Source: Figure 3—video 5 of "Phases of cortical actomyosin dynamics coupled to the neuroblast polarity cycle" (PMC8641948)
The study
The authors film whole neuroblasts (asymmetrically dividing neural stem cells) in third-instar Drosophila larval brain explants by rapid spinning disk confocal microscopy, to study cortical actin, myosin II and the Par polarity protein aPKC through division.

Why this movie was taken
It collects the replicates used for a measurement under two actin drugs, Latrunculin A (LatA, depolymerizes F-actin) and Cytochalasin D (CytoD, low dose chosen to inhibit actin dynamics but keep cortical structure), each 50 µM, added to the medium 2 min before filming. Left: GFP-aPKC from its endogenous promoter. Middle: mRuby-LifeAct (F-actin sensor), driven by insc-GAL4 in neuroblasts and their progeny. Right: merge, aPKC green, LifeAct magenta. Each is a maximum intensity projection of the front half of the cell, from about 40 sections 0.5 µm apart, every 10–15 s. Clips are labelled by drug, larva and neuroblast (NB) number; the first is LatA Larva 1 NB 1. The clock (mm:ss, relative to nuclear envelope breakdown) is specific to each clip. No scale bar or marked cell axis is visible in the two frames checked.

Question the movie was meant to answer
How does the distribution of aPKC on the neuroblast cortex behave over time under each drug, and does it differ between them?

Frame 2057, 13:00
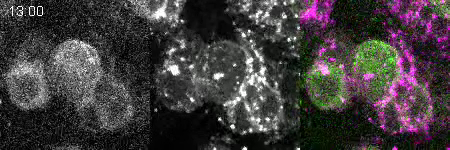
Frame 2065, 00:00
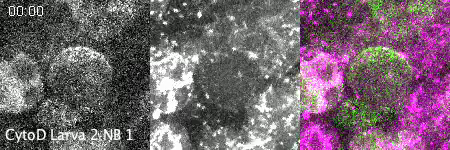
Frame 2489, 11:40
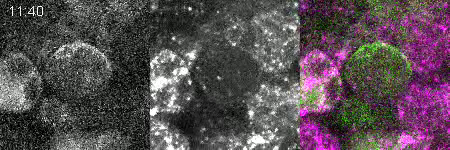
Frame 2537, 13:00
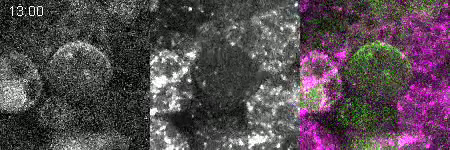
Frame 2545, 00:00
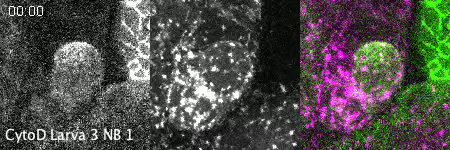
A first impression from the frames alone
Late under CytoD, actin foci gather near mid-cell below the aPKC cap, a possible trace of a contractile ring that cannot assemble. Seen: in the Larva 1 neuroblast, scattered small LifeAct puncta give way to a large clump near mid-cell by 12:10. In the Larva 3 neuroblast, several puncta line up across the middle by 13:00. Neither cell furrows. Known: equatorial Rho signalling normally recruits and assembles F-actin at anaphase, around or before these clock times in untreated cells. Inference: the division-site signal may still switch on and capture or merge existing foci although CytoD blocks filament growth. If so, the cells have left metaphase, which would also bear on why their caps persist. Chance merging, or foci stopping at the edge of the aPKC domain, are alternatives.

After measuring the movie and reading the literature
Drug-stalled actin spots gather at mid-cell
In two of five fly neural stem cells given an actin drug, scattered actin spots gathered into a clump or line across mid-cell about ten minutes into mitosis, and neither cell had furrowed when its clip ended at 13 minutes; whether this marks the division site is untested.

Cytochalasin D breaks the actin of these dividing stem cells into bright spots, and the authors describe the cortex as relatively static. In two of the five CytoD cells that description fails about ten minutes after nuclear envelope breakdown. What cannot be tested here comes first: no chromosome, Rho or myosin marker and no depth information exist, so the cause is inference.

In the Larva 1 cell, spots on the lower half slide up and sideways, line up and fuse into one bar. Mid-cell spot intensity rises from 1991 to 4523-4897 while the basal region falls from 2259 to 177. In the Larva 3 cell, spots form a line across the middle from about 11 min; mid-cell intensity rises from 2160 to 3343 as the basal region loses signal and the apical region loses less. Sliding the measuring band along the axis puts the largest gain at 55% of cell length in both. A brightness-independent measure agrees: mid share 0.37 to 0.75 and 0.35 to 0.60, with no rise in the other three CytoD cells. None of five LatA cells gathers foci there.

Several results limit this. Shifting the time series reproduces the Larva 1 jump 11% of the time and the Larva 3 jump 2%. Tracks show no general convergence, and many mobile spots simply travel apically, so residual apical movement that stalls at mid-cell remains a serious rival. Stopping at the aPKC cap edge fits Larva 1 but not Larva 3.

The apical aPKC edge pushes out by about 2 px after 9.5 min in just these two cells. That resembles anaphase extension (PMC6524966), but equal or larger shifts occur earlier in Larvae 2 and 3 without gathering, the LifeAct edge in Larva 3 barely moves, and a 2-of-5 match is a 1-in-10 chance. It is a clue only.

The favoured account is that in these two cells the division-site signal gathered leftover actin without building a ring. Actin normally collects there before furrowing (PMC5680339), and Rho, anillin and septins can find the equator when actin is drugged (PMC7575755). What is new is the behaviour of F-actin foci in CytoD neuroblasts.

The paper measures aPKC at 7.5 min, before the event, and Fig 3C pictures a cell without it. Its Fig 3A' kymograph probably contains the Larva 3 spots, uncommented. No other CytoD clip of a different cell runs late enough. Filming more cells past 15 min with a chromosome marker and myosin II would decide it.

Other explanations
(a) Residual apically directed movement piling up at mid-cell (0.25). For: most mobile foci in L1, one in L3 and one in L2 go apically; most of the mid gain is matched by basal loss. Against: L3 loses apical foci too; sideways fusion in L1; late onset. (b) Foci stop at the lower edge of the aPKC domain (0.05). For: in L1 the cap half-level (51-57%) is at the clump. Against: in L3 it is 19-24%, the line at 53-58%. (c) Chance merging, selective fading or cell rotation (0.2). For: 2/5 cells, L1 shift null 0.11, foci fade in L4 and L5. Against: absolute mid intensity rises in both, at the same position and similar clock time. (d) Foci of an overlying progeny cell or internal actin (0.05). For: projection hides depth. Against: foci rearrange inside the neuroblast outline while neighbours do not shift.

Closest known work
Nearest opened: PMC7575755: in LatA-treated Drosophila S2 cells Rho1 drives anillin-septin structures at the equatorial membrane. Same: equatorial recruitment persists when actin is drugged. New here: F-actin foci, CytoD, neuroblasts in explants, and seen in only 2/5 cells. PMC1762308 (opened): myosin II reaches the S2 equator without F-actin. PMC5680339 (opened): LifeAct accumulates at the prospective furrow in untreated neuroblasts. PMC6524966 (opened): LatA neuroblasts fail to extend apically. PMC5783611 (opened): LatA causes neuroblast cytokinesis failure. PMC8174105 (opened): LatA makes membrane domains nearly static. PMC8714119 (abstract only): sea urchin rings start as equatorial clusters. PMC5117871 (abstract only): flow compresses equatorial actin.

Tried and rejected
Pooled track velocity versus position gave no convergence. aPKC-boundary capture fails in L3. Drift rejected. fig3-video2 as replicates: clips too short. L5's late SD fall (19.8 to 8.9) is not mid-cell gathering: mid share falls and the gain is at 75%. Apical edge movement as proof of anaphase: downgraded to a clue after a check.

